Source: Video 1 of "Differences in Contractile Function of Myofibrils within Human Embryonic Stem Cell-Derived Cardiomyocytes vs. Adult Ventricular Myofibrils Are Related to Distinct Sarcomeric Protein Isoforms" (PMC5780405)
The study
The authors differentiate human embryonic stem cells into cardiomyocytes in suspension culture, plate them at low density on laminin-coated glass cover-slips and keep them there for weeks (35-56 days for the cells used in this study). They then measure force in the myofibrils of single detergent-demembranated cells, and compare it with myofibrils isolated from adult human donor ventricles. They also compare the sarcomeric proteins of the two.

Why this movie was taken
It shows the starting material, a single intact (not demembranated) cardiomyocyte on a laminin-coated cover-slip in cell culture medium at 37°C. No drug treatment, electrical stimulation or attachment to a force probe is mentioned for this cell. Imaging is phase contrast, greyscale, in a single panel, with no fluorescent marker. The file has 70 frames of 767 by 215 pixels. Frame interval, total duration and scale are not given, and no clock or scale bar is visible in the frames supplied.

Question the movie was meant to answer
What, if anything, does an intact, living cell of this kind do on its own in culture, and where in the cell and with what timing?

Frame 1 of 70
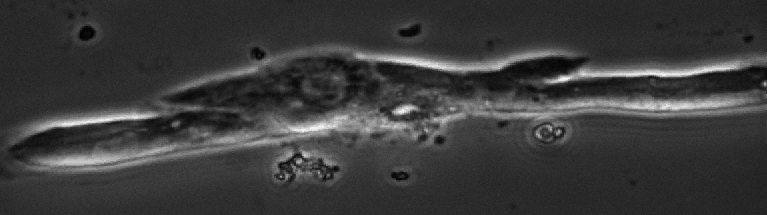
This is a single human cardiomyocyte made from embryonic stem cells, living alone on laminin after weeks in culture. It has grown into a long, tapered strap: a thick central body holds what is probably the rounded nucleus, with granular cytoplasm beside it, and two arms run out along one axis, one tapering to a tip and the other continuing beyond the field. Short pointed side processes lie along the same axis. The arms are phase-dense, as expected if they are packed with myofibrils and mitochondria, though striations cannot be resolved here.

In such cells generally, membrane depolarisation admits calcium through L-type channels, which triggers release from the sarcoplasmic reticulum. Calcium binds troponin, myosin pulls on actin and the sarcomeres shorten, then calcium is pumped away and they relax. Integrins hold the cell to laminin, so the shortening works against fixed anchorage. Immature stem-cell-derived cardiomyocytes often pace themselves, through spontaneous pacemaker currents and calcium cycling, and nothing is mentioned here that would stimulate this cell. The movie tests whether it does so.

The cell looks intact and well spread, with smooth edges and no blebs or rounding up. One frame cannot say whether it is resting or contracted, so this shape serves as the reference.

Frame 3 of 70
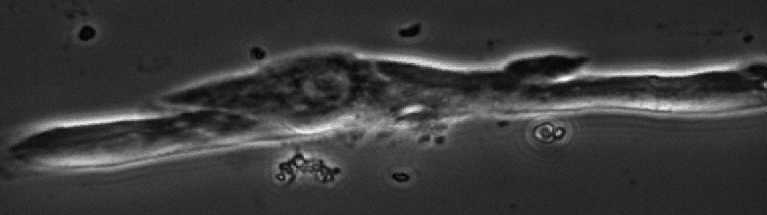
The cell is contracting with no stimulus mentioned, and frame 1 now looks like the more relaxed state. By frame 2, the granular contents of the tapered arm and the nucleus beside them have been drawn toward the opposite arm, while the bright inclusion has hardly moved lengthwise, so the central body between them has shortened. The short side process on the opposite arm has become stubbier, with a blunter base, and a dark bulge appears where that arm leaves the field. At frame 3 relaxation has already begun: the tapered arm's contents are roughly halfway back, while the bright inclusion and the cytoplasm next to the side process have swung away from the tapered arm. The tapered tip, the side process's point and the surrounding debris barely move, which rules out stage drift.

Contents moving between nearly fixed ends suggest sarcomeres shortening against integrin anchorage, with stronger segments stretching weaker ones. The trigger is probably a self-generated action potential and calcium transient, though neither is measured here. Both arms change within one frame step, suggesting near-synchronous activation, but a fast wave cannot be excluded. Full relaxation and repetition, needed to call this beating, are not yet seen.

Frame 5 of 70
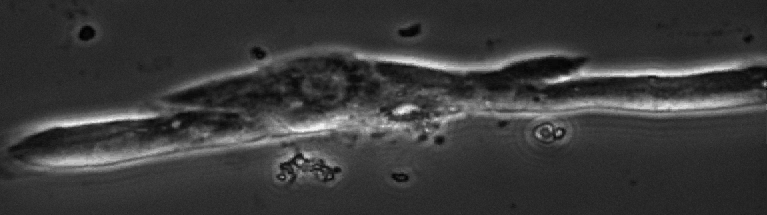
The cardiomyocyte relaxes, completing one contraction–relaxation cycle and supporting the earlier reading of frame 1 as the relaxed state. By frame 4 the granular contents of the tapered arm have slid almost fully back toward its tip, the side process has a long, smoothly tapering base again, and the bulge where the opposite arm leaves the field has flattened. The bright inclusion has shifted back toward the tapered arm, and nearby granules look sharper, perhaps because the cell has stopped moving or thinned back into focus. Frame 5 is almost unchanged, so the cell is now at rest.

Relaxation probably follows calcium removal by SERCA and sodium–calcium exchange, which lets troponin switch the thin filaments off and cross-bridges detach. Titin and the stretched, anchored regions could then restore length. Shortening was present within one frame step, whereas recovery spreads over about two, from the peak at frame 2 through the half-relaxed frame 3 to frame 4. The tapered arm and the far part of the opposite arm recover together, as expected of cell-wide control. The bright inclusion and the cytoplasm next to the side process are displaced later, so the length change shifts along the cell during relaxation. A second twitch is still needed to show rhythm.

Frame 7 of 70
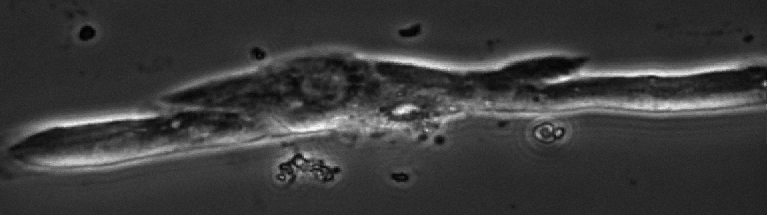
The cardiomyocyte stays relaxed. From frame 5 to frame 7 the granules of the tapered arm, the bright inclusion beside the body and the long-based side process all hold their positions, with no local twitch or creeping shortening in either arm. The resting phase now spans at least frames 4 to 7, longer than the two frames (2 and 3) in which the cell was seen contracted. The earlier shortening was therefore a discrete twitch with a full pause after it, rather than continuous writhing or a sustained contracture.

Cytosolic calcium is probably low enough here to keep the thin filaments largely switched off. If the cell paces itself, its membrane may be drifting slowly toward threshold during this pause, through pacemaker current and calcium leak driving sodium–calcium exchange, but that would be invisible in phase contrast. Whether the pause ends in another twitch remains to be seen.

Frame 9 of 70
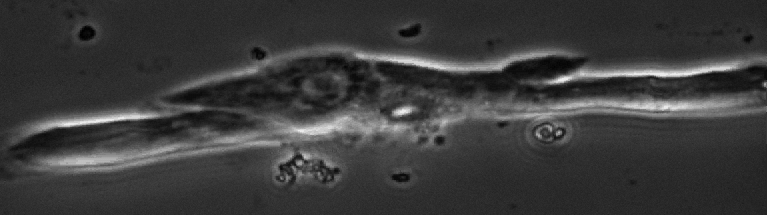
The cardiomyocyte fires a second twitch, so the first was not a one-off. It is still at rest in frame 8. Frame 9 catches the shortening under way, a little under half as far as in frame 2: the base of the side process is starting to blunt, the dark contents of the tapered arm and the nucleus have moved partway toward the opposite arm, and the body's lower margin has changed shape. The tips and surrounding debris stay put, so sarcomeres are again shortening between laminin-anchored ends.

Onset falls within one frame step, and both arms have covered a similar fraction of their movement, which favours a propagated action potential releasing calcium throughout the cell. The bright inclusion has barely moved lengthwise, because it lies near the balance point between the two sides. The fine granules blur, as expected if they are moving during the exposure, so they are poor guides here.

Onsets are about seven frames apart (1–2, then 8–9). With no stimulus mentioned, self-pacing is now likelier, but one interval cannot show regularity.

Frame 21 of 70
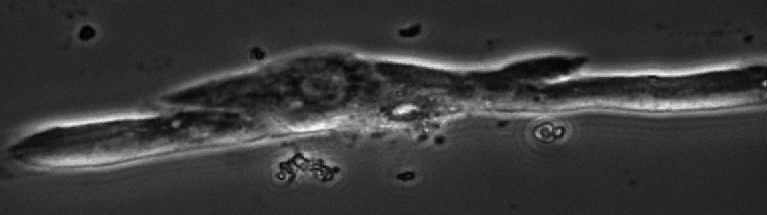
The cardiomyocyte completes its second twitch and fires a third. The second peaks at frame 10, is about two-thirds recovered at 11 and close to rest at 12. The cell then stays quiet through frame 16, is strongly contracted at 17, half relaxed at 18 and at rest again by 20. Onsets now fall at frames 1–2, 8–9 and 16–17, intervals of about seven and eight frames. With no stimulus mentioned, this points to fairly regular beating, probably paced by the cell's own membrane currents and calcium cycling.

Shortening takes one to two frames, blunting the side process as the tapered arm's contents move toward the body. Relaxation takes about two to three, with frame 19 still part-way back. Slower calcium removal and cross-bridge detachment could explain this.

In both beats the bright inclusion first dips sideways with the bulging body and only slightly toward the tapered arm. It then shifts away from that arm, at frames 11 and 18, before returning. Segments on either side probably pull with unequal strength or timing. The resting outline matches across beats, so the laminin attachments hold and the shortening is fully reversed.

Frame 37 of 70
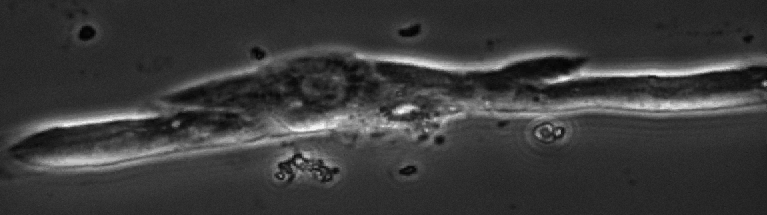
The cardiomyocyte beats twice in this stretch, and its resting state is unchanged: outline, granules and attached tips at frame 37 match frame 21. The fourth beat is strong at frame 25, half relaxed at 26 and near rest by 28. After a quiet spell the fifth starts at 32, is full at 33 and is back near rest by 35. Onsets at 24–25 and 31–32 keep the seven-to-eight-frame rhythm, so the pacemaker has not skipped.

The slow-looking start at 32 is useful, because it catches both arms early. The tapered arm, the base of the side process and the far part of the opposite arm have all covered a little under half of their movement, so no lag between the arms can be detected. That fits an action potential spreading almost at once through the cell.

Relaxation is less uniform. At 26 and 34 the tapered arm's granules are sliding back toward its tip, yet the bright inclusion and the cytoplasm beside the side process have swung away from that arm. The segment at the base of the side process is therefore probably still short as the central body re-lengthens. Slower local relaxation or uneven stiffness could explain this.

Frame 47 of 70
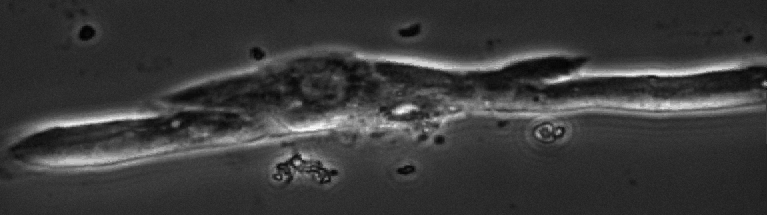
The cardiomyocyte beats once more and returns to the same resting state. It is quiet at frames 37 to 40, contracted at 41, mostly relaxed at 42 and at rest again from 44 to 47. At 41 the tapered arm's contents have moved toward the body and the nucleus with them. At 42 the granules beside the body smear along the cell's long axis and the bright inclusion sits further from the tapered arm, while the attached spots just outside do not move.

The tapered arm's granules are about three-quarters of the way back at 42, so this is the same late phase seen at frame 34, with the segment at the base of the side process probably still short. That supports uneven relaxation along the cell as a repeatable feature. Onset falls between 40 and 41, about nine frames after the last, so the interval may have lengthened slightly, although up to a frame of this could be sampling.

The resting outline and attached tips match frame 37, showing no accumulating shortening, detachment or sign of calcium overload.

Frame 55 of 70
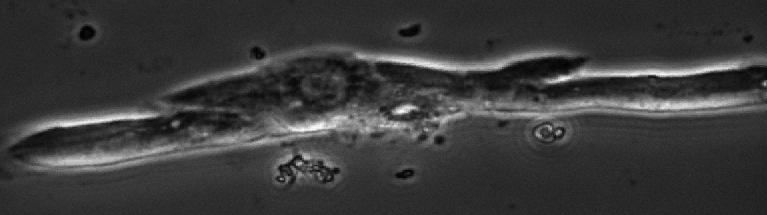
The cardiomyocyte beats again and returns to the relaxed state seen at frame 47. It is quiet at 48, clearly displaced at 49, close to rest at 50 and still from 51 to 55. Onset falls at about 48–49, eight frames after the last, so the self-paced rhythm continues without a skip.

Frame 49 probably catches the beat after its peak. The tapered arm's contents are already about halfway back, while the bright inclusion and the cytoplasm beside the side process have swung away from that arm, the same arrangement as in frames 3, 18 and 26. The full rise of the twitch therefore fits between two frames here. The segment at the base of the side process again seems to hold its shortening while the central body re-lengthens.

The side process regains its long tapering base, and the granules, inclusion and attached tips return to their resting positions. The sarcomeres reach the same resting length and the laminin anchorage holds, with no sign of fatigue or contracture.

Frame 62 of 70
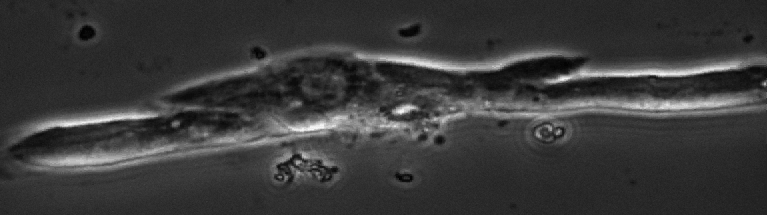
The cardiomyocyte beats again and is back at rest by frame 59, staying quiet through frame 62. Onset falls between frames 55 and 56, about seven frames after the one at 48–49, so the regular rhythm holds.

The sequence repeats the earlier one. At 56 the tapered arm's contents smear, the body's lower margin bows and the bright inclusion dips sideways. At 57 the tapered arm is mostly released, while the inclusion shifts away from it and the base of the side process is still blunt. The segment at that base therefore probably stays short for longer, pulling the relaxing central body toward it. The nucleus shows a clearer ring at 56, perhaps as the body thickens and changes focus. Full recovery of the resting shape argues against residual calcium-driven tension.

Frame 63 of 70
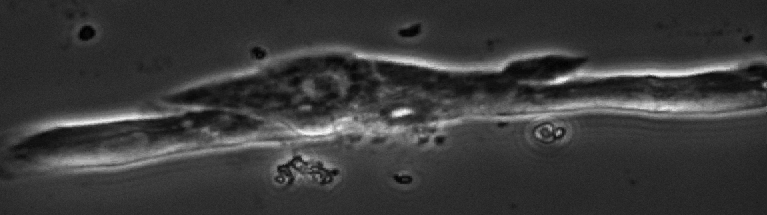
The cardiomyocyte starts another beat: it is at rest in frame 62 and clearly shortened in frame 63. This onset comes seven frames after the one at 55–56, matching the usual interval and again pointing to fairly regular self-pacing, with no stimulus mentioned.

Both arms are engaged by frame 63. The tapered arm's contents have moved toward the body, and the side process on the opposite arm is already short and blunt-based. The nucleus shifts away from the tapered arm while the bright inclusion moves slightly toward it, so the central body is being compressed from both sides and most of the shortening falls between them. The tapered arm's contents move largely as a block while its tip stays put, so the part nearest the tip is probably stretched. The nuclear ring again becomes clearer, probably as the body thickens and changes focus.

With both arms moving in the same frame, near-synchronous activation remains the best reading, although a lag shorter than one frame is possible. The tips hold, so the sarcomeres are still pulling against intact anchorage.

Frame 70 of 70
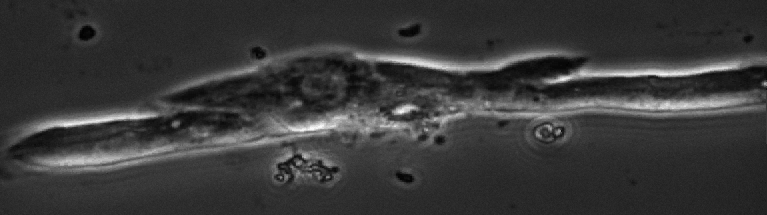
The cardiomyocyte completes this beat and rests again. At frame 64 the tapered arm's granules smear as they slide back toward its tip, while the base of the side process is still blunt and the bright inclusion shifts away from the tapered arm. By 65 the side process has largely regained its long base and the inclusion is returning; from 67 to 70 the cell is still. The far part of the opposite arm recovers in step with the tapered arm, so the delay belongs to the segment at the base of the side process rather than to that whole arm. Slower calcium removal or cross-bridge detachment there, or a stiffness difference, could explain it, with the inclusion pulled toward the segment still bearing tension.

Onsets fell at 1–2, 8–9, 16–17, 24–25, 31–32, 40–41, 48–49, 55–56 and 62–63, averaging about 7.6 frames apart. The next is due around now, so the quiet frame 70 is no sign of stopping. With no stimulus mentioned, the cell appears to beat spontaneously, regularly and reversibly, though the pacemaker mechanism is untested and no rate per minute can be given.

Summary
This lone human cardiomyocyte, derived from stem cells, shortens and relaxes repeatedly between ends held on laminin. Nine beats are seen, with shortening first present in frames 2, 9, 17, 25, 32, 41, 49, 56 and 63, and none is skipped. Intervals average about 7.6 frames. In each beat with a frame near its peak, the tapered arm's contents and the nucleus move toward the opposite arm while the bright inclusion hardly moves lengthwise, so the central body is compressed and bulges sideways; the side process blunts. Shortening takes one to two frames and recovery about two to three; the cell then rests.

In cardiomyocytes generally, an action potential triggers calcium release, calcium binding to troponin permits myosin to pull actin, and calcium removal allows relaxation. In related cells made from induced stem cells, spontaneous calcium transients need L-type calcium entry and a store refilled by SERCA (PMC3069979). That sequence probably operates here but was not measured. Resting shape at frames 7, 37, 55 and 70 closely matches frame 1, so shortening is reversible and anchorage holds.

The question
The movie answers this well for one cell. An intact cell, with no stimulation mentioned, contracts rhythmically and relaxes fully. Frames 1–4 show a complete cycle, frames 8–13 the second, and frames 24–28, 40–44, 48–51, 55–59 and 62–67 later ones. Shortening is concentrated in the central body, between the tapered arm and the bright inclusion, and both arms take part; the visible tips barely move. In frames 9 and 32, which catch the rise, both arms have covered a little under half of their movement, so activation is near-synchronous at this sampling. Timing is regular, but without a frame interval it cannot become beats per minute. Spontaneous pacing is the likeliest reading; the trigger, calcium and force were not measured. One cell cannot show how typical this is.

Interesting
First, shortening seems to move along the cell during relaxation. While the tapered arm and central body are releasing, at frames 3, 11, 18, 26, 34, 42, 49, 57 and 64, the inclusion and neighbouring cytoplasm swing away from the tapered arm, so the segment at the base of the side process probably stays short longest. The far part of that arm recovers in step with the tapered arm, so the delay is local. Slower local calcium removal, slower cross-bridge detachment or uneven stiffness could explain it. Confidence is good that the pattern repeats, low on the cause. Fast calcium imaging with sarcomere tracking along the cell would separate these.

Second, the pacing is steadier than the frame counts suggest. Raw intervals range from seven to nine frames, but allowing for how far into the beat each frame falls narrows them to roughly 7.3 to 8.0, a spread of about 0.3 frame. Most of the apparent variation is therefore sampling. The funny current is reported to contribute to automaticity in these cells (PMC3477113), and ivabradine, which blocks it, alters beat-to-beat variability in spontaneously beating stem-cell-derived cardiomyocytes (PMC6773847). Longer, faster recordings with ivabradine, or with ryanodine to disturb store release, would test what paces this cell.

Third, the body bulges sideways at each beat, and the nuclear ring clears near the peak, for example at 56 and 63. Near-constant volume would make a shortening cell thicken, perhaps straining the nucleus rhythmically. The bulge and the displacement of the nucleus are well supported; nuclear strain is speculative, since focus changes could sharpen the ring. Three-dimensional imaging of a labelled nucleus, with and without the myosin inhibitor blebbistatin, would test this.

